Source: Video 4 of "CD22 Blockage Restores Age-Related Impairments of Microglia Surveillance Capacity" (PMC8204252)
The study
The authors image microglia, the brain's resident immune cells, by two-photon microscopy in freshly cut, living brain slices from mice. They measure cell shape and process movement, and test how age and a CD22-blocking antibody affect them.

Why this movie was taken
It illustrates the basic slice assay; no drug or antibody is mentioned for it. The mice are CX3CR1-GFP reporters, in which microglia carry GFP, shown here in white on black. There is one panel, recorded 80 µm below the slice surface, away from the cut face. By the general methods, slices are 300 µm thick coronal hippocampal sections perfused with oxygenated artificial cerebrospinal fluid, and each frame is a maximum projection of a stack about 60 µm deep (1 µm steps), aligned in x and y. The printed clock runs from 0 to 27 min over 10 frames, so about 3 min apart. Scale bar 20 µm (caption). The animal's age and the exact brain region are not stated for this movie.

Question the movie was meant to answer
What do microglia deep in an acute slice look like, and what, if anything, do their cell bodies and processes do over time?

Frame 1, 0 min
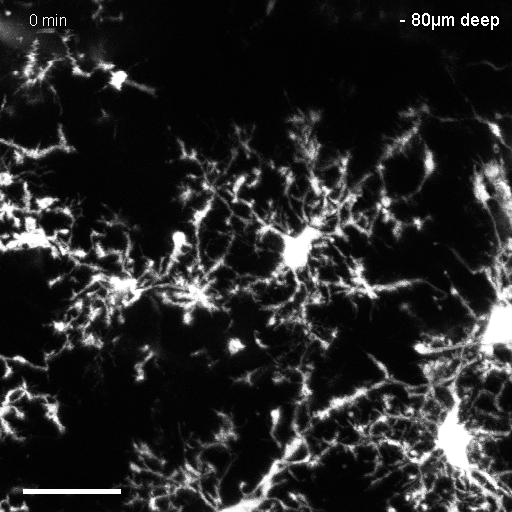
Microglia, the brain's resident immune cells, express GFP from the CX3CR1 locus here, so the reporter fills their cell bodies and branches while neurons, astrocytes and vessels stay dark. In healthy brain, each microglial soma largely stays put while its processes extend, retract and sample the surrounding synapses and cell bodies. From other work, this surveillance relies on actin remodelling and is tuned by the potassium channel THIK-1, while ATP from injured cells steers processes toward damage through P2Y12. Slicing is itself an injury, so the movie asks whether cells 80 µm below the cut face still look and behave like surveying microglia.

At the start they are ramified. The central cell has a compact soma several micrometres across and a finely divided arbor spanning roughly 50 µm, with branches spread around it rather than drawn to one side. Neighbouring arbors approach or overlap, though the projection through depth can make separate cells seem to touch. Some branches curve around unlabelled spaces, probably neuronal somata or vessels. To the left of the central cell, several processes end in swollen bulbs, one especially large; these could be exploratory tips, contact sites or early responses to slicing. None of the cells is rounded and stripped of branches, but motility cannot be judged from one frame.

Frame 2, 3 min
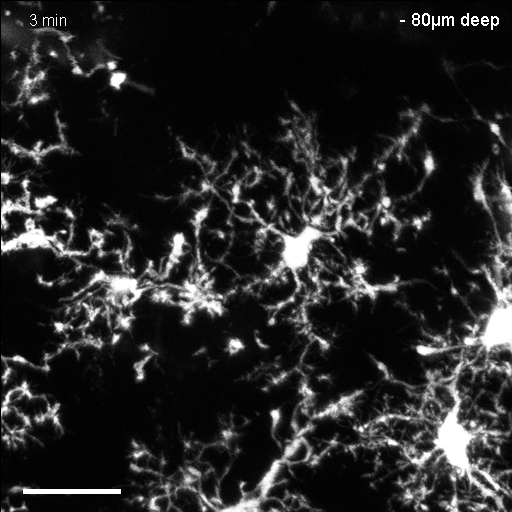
The microglia are surveying: over three minutes their somata and main branches hold position while the fine arbor is rebuilt around them. The central cell sends a thin process several micrometres out from its left-hand branches into previously empty space, roughly 2 µm/min if it grew steadily, which fits process speeds reported in living brain. On its opposite side, a thick process has shortened and thinned to a faint strand, and below it a long branch from a neighbouring arbor is now interrupted.

Growth and loss occur together in different directions, so there is no sign yet of arbors converging on one injury source. Local actin assembly and disassembly probably drive this, since both happen within minutes on stable parent branches. The large bulb has become a narrower, elongated club, while the nearby tuft has spread short fingers. That favours a changeable tip over a fixed, degenerating swelling, though contact with something unlabelled remains possible.

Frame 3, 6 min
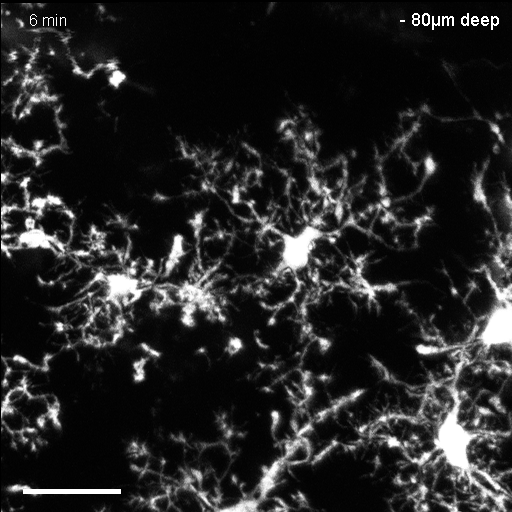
The microglia keep surveying, but individual processes work in bursts and switch direction rather than growing steadily. The thin process the central cell had sent out on its left has stalled at about the same reach and its tip has thickened, so the earlier speed described a brief run. The tuft above its soma has drawn back about 2 µm and curled, while branches on its right now trace a continuous loop.

The ramified cell to the left reorganises most. Its loose branches below the soma now outline a ring around a dark space roughly 8 µm wide, perhaps wrapping an unlabelled cell body. Above it, a small loop has become a star of fine, filopodia-like protrusions; in other work such protrusions are actin-based and promoted by cAMP. The club stays put as its stalk fades, so it now looks less changeable than I suggested.

Somata remain anchored, and the arbors show no shared direction. The left cell's soma, only partly bright at the start, is filling out, while the soma at the right edge shrinks and a thick process at the upper left dims in place without shortening. Such opposite changes suggest the tissue is drifting slowly in depth, so a branch that only fades need not have retracted.

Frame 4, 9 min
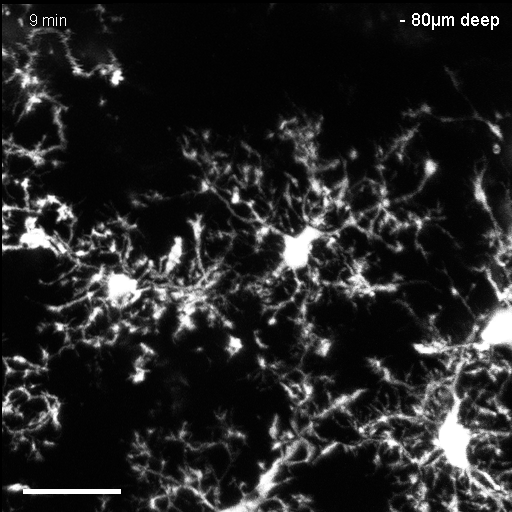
The microglia keep surveying through repeated cycles of growth and withdrawal at the same branches, and structures that looked closed a moment ago are already coming apart. The central cell's left-hand process was paused rather than finished: it now reaches about 4-5 µm farther as a faint, frayed strand, roughly 1.5 µm/min. On the cell's other side, the loop has opened into separate branches, so it was probably a passing overlap or brief contact.

The cell to the left has partly dismantled the ring below its soma, leaving its lower arc, which weakens my suggestion of stable wrapping. Its star of fine protrusions has given way to longer, curved branches, while a nearby bulb-tipped process has splayed into a fork. Such switching between filopodia, swellings and branches probably reflects local actin turnover. The club persists, so not every ending is equally dynamic.

Somata still hold their places, and the changes remain scattered, unlike convergence on a single injury.

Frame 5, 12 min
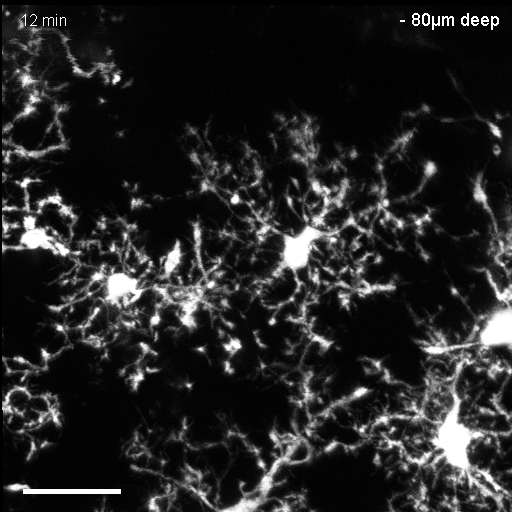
The microglia are now probing the previously sparse gap below and between the left and central cells. A faint speck there has become a small star with a trailing filament, another star appears deeper in the gap, and the compact bulb above has branched, with a second bright fragment just below it. These are probably process tips whose stalks are too thin or too far outside the stack to resolve; shed fragments are possible but less likely, given the rapid shape changes.

The central cell's long left-hand process has largely paused, and its tip has condensed into a finger-bearing clump, repeating the stall-and-thicken phase seen at 6 min. Below its soma, a separate-looking bulb is now a wedge that appears joined to a descending branch. The forked process beside the club has resolved into one pointed tip, and the club itself has tapered, so even that slower ending is remodelling.

Somata remain fixed, and the new tips are dispersed rather than gathered at one target.

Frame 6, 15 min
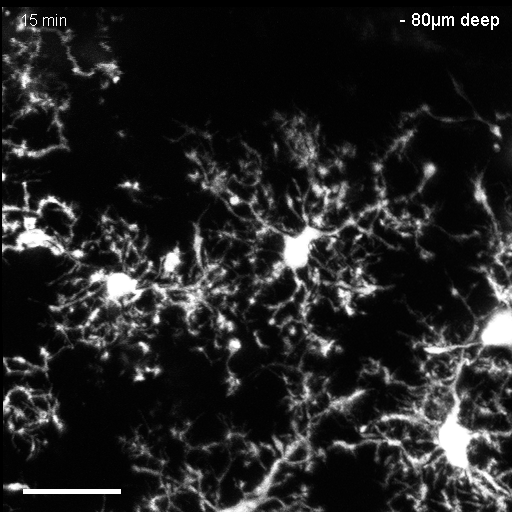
The microglia extend one tip into the gap while withdrawing others, so they keep redistributing their sampling instead of steadily filling the space. Between the left and central cells, the branched bulb has rounded up, and a fine stalk now joins it to the fragment below, which has become a frilly tuft reaching roughly 3-5 µm farther, a little over 1 µm/min. A second, hair-thin thread arcs toward the same tuft from a branch below the central soma. These links support my reading of the pieces as thinly connected process tips rather than shed debris. The deeper star has vanished, and the left cell's lower branch has broken up into small remnants.

The central cell's long left-hand process, which had advanced and paused since 3 min, has lost its visible stalk and its fingered clump, while a fragment beside the old tip has brightened. It has probably been withdrawn or thinned below detection. On the opposite side, the thick right-hand finger has tapered to a thin strand as a side branch beneath it lengthened, and a neighbouring arbor's bulb-ended process has lost its bulb and broadened near its base. Local actin remodelling is the likely driver. The club has shortened and thickened again, so its tapering was reversible.

Somata remain anchored, still without convergence.

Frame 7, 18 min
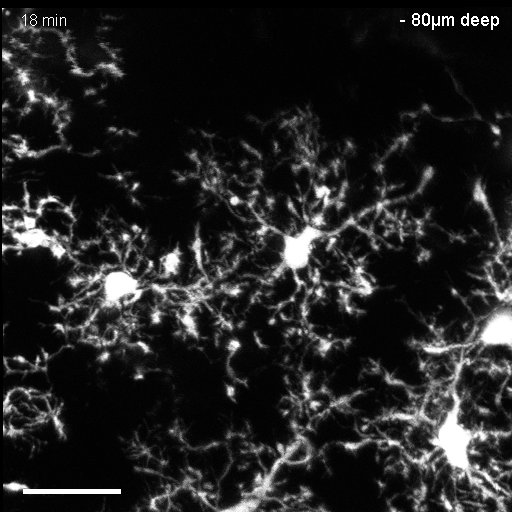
The microglia rework neighbouring branches at once, thickening some while others thin. On the central cell's right, the bulb-ended process has become an elongated club on a thicker, continuous stalk, while the branch rising beside it has thinned until its outer part hangs on only a faint strand. The changes look reciprocal, but the club shows no overall gain in GFP signal as the branch dims, so a transfer of cytoplasm between them is only a guess; separate remodelling or movement in depth fits as well.

In the gap, the frilly tuft has condensed into a compact bulb about 2 µm farther out; its stalk has thickened and grown a side twig. This further supports a connected, advancing tip. The remnants beyond the left cell have meanwhile shrunk to a speck with a faint filament, and the loose ring to the right of that cell's soma has collapsed into a thick wedge.

At the upper left, a neighbouring arbor has sent a thin process about 6 µm into empty space, near 2 µm/min, matching the earlier bursts. Somata remain anchored and growth is still scattered.

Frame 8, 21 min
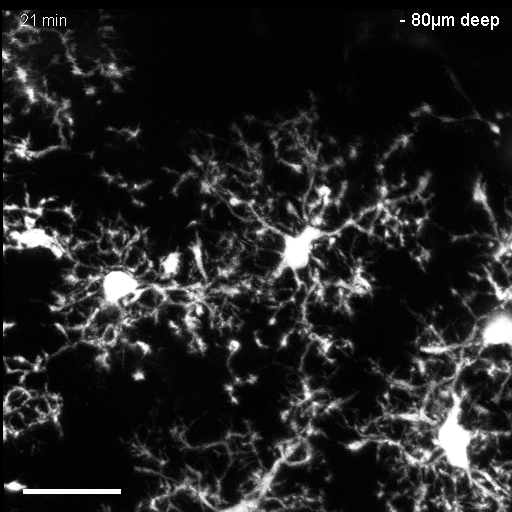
The microglia rework several of their recent moves, which shows how short-lived each surveillance choice is. On the central cell's right, the club has frayed and shortened while its stalk sprouts side twigs, and the neighbouring rising branch has swollen at its base though only a thin strand still holds its outer part. Both branches gain signal together, which does not fit a simple exchange of cytoplasm between them. The thin process sent out at the upper left has stalled rather than gone: its stalk is fainter, and its tip, about 1 µm short of its earlier reach, has condensed into a small fork. This resembles the stall-and-thicken phase seen on the central cell at 6 min.

In the gap, the advancing tip has divided: its side twig has swollen into a bulb about 2 µm farther out, the main bulb has split into two beads, and the stalk has thinned, perhaps as cytoplasm moved outward. Below the central soma, a strand that had dimmed by 18 min is distinct again, reaching the arbor below. Because it was also present from 3 to 12 min, it is probably a lasting contact or overlap in depth; microglia usually occupy largely separate territories.

The tuft above the soma extends about 2 µm. Somata remain anchored.

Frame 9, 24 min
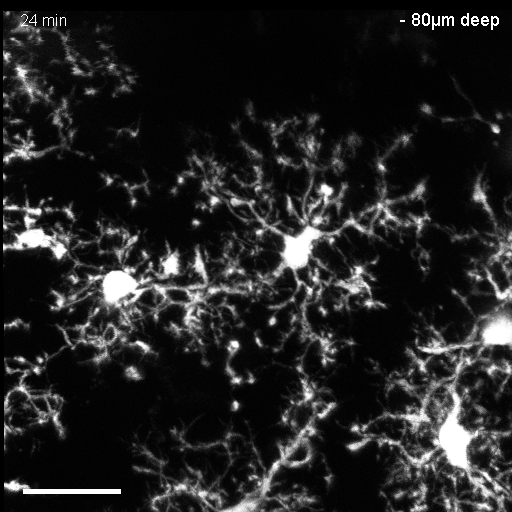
The microglia keep reshaping single branches, thickening a stalk at one moment and thinning it at the next. In the gap, the stalk has thickened again while its side bulb has shrunk to a small twig, so the outward flow I inferred at 21 min has probably partly reversed. The two end beads have given way to one bead, roughly 1 µm farther out, joined to the stalk only by a barely detectable thread. The tip is therefore probably still tethered, although shedding cannot be excluded. Below the central soma, a branch has thickened into a curved finger while its terminal bulb stays in place on a narrow link.

On the central cell's right, a compact tuft has opened and sent a process nearly 4 µm outward, just over 1 µm/min, while the clump beyond it has thinned into a small loop. Above the soma, the tip that had just advanced has withdrawn as another grows to its left. The link to the lower arbor persists, so it is more than a momentary touch or overlap. At the upper left, the stalled process still holds its small tip in place. Somata remain anchored.

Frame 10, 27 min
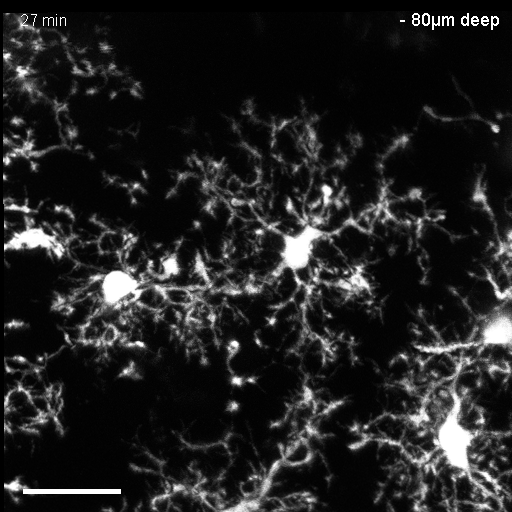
The microglia end the recording as they began, surveying with fixed somata and constantly redirected processes. On the central cell's left, a branch that had been broken into beads is again a continuous process and its tip advances about 2 µm. A right-hand tip advances about 3 µm, near 1 µm/min. The process that had just grown from its lower right tuft has withdrawn into a dense clump.

Below its soma, the terminal bulb keeps its narrow link to the branch and now puts out short fingers of its own, so a swelling on a thin neck can be an active tip. In the gap, the far bead has not advanced, and a faint thread still runs to it from the stalk, which favours a tethered tip over a shed fragment. At the upper right, a bulb-ended branch has become a smooth, thicker strand, perhaps as cytoplasm flowed back from its tip. Left of the central cell, the club's base now curves around a small dark space, perhaps a contact, though nothing engulfed is visible.

Over 27 minutes, no cell migrates or polarises toward a common target, which argues against a strong local damage response at this depth but cannot exclude subtler activation by slicing. The left cell's soma has grown rounder and brighter since the start. As the right-edge soma has dwindled over the same period, depth drift is the likelier reason, although some true rounding is possible.

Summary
Microglia keep a stable frame of soma and main branches and rebuild the fine arbor around it, so resident cells can sample a local territory without migrating. At 0 min the central cell carried a finely divided arbor about 50 µm across. By 3 min it had sent a process into empty space to its left, which stalled and thickened at 6 min, advanced again by 9 min, condensed at 12 min and lost its visible stalk at 15 min. Bursts ran at roughly 1–2 µm/min.

From 12 to 18 min thin tips probed the gap below and between the left and central cells. At 21 min the leading tip divided into beads, while a process sent out at the upper left at 18 min stalled and kept its tip in place. From 18 to 27 min bulbs and stalks thickened and thinned in turn, probably through local actin remodelling; cytoplasm may shift within a branch, but its exchange between branches was not supported. Gains and losses stayed scattered and nearly balanced, at about 6–9% of the labelled area each per 3 min. At 27 min the main somata held their places within about 1 µm, and the arbors remained ramified, with about a tenth less labelled area.

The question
Deep microglia are ramified, with compact, stationary somata and finely branched processes that extend, retract, swell and divide within minutes. The movie answers this clearly: 0 min shows the shape, 6 and 15 min show growth with loss, and 21 and 27 min show reshaping around fixed somata.

Slow depth drift limits the reading. From the first minutes the left cell's soma fills out and rounds as the right-edge soma dwindles, and a bulb and thick process at the upper left fade in place. True rounding of the left soma is possible but less likely.

The paper's companion movies help. At the slice surface, several cells are rounded or sparsely branched among many small spheres, whereas in vivo the cells are ramified with fixed somata, as here. Under cytochalasin B, which blocks actin assembly, turnover in another slice falls from about 8% to 3% of labelled area per interval, supporting an actin-driven process. These resemblances do not show that slicing left the deep cells unaltered: in other work, microglia in acute slices change shape and move toward the cut surfaces over hours (PMC11208608).

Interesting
A loop in the lower arbor's main branch surrounds a dark space a few micrometres wide throughout, while twigs around it turn over. It may encircle a neurite or a narrow vessel. I am fairly sure that it persists, but not what it encloses; single optical planes with vessel and neuronal labels would tell.

A bulb in the gap stays put for 27 min while, from 15 min, a beaded filament extends below it, its farthest bead about 12 µm away by the end. A barely detectable thread still reaches that bead at 24 and 27 min, and another hair-thin thread runs toward the structure from the central cell's lower branches. The bulb could be an anchored node feeding an advancing tip, perhaps belonging to the central cell. I am fairly confident that it is connected, less so to which cell; a membrane-targeted reporter, faster stacks and photobleaching one bead would test this.

When the central cell's long left-hand process loses its stalk at 15 min, fragments beside its old tip persist and re-branch until 27 min. They may hang on a tether too thin to see, or belong to a process at another depth. Confidence is low; whole-volume tracing would decide.

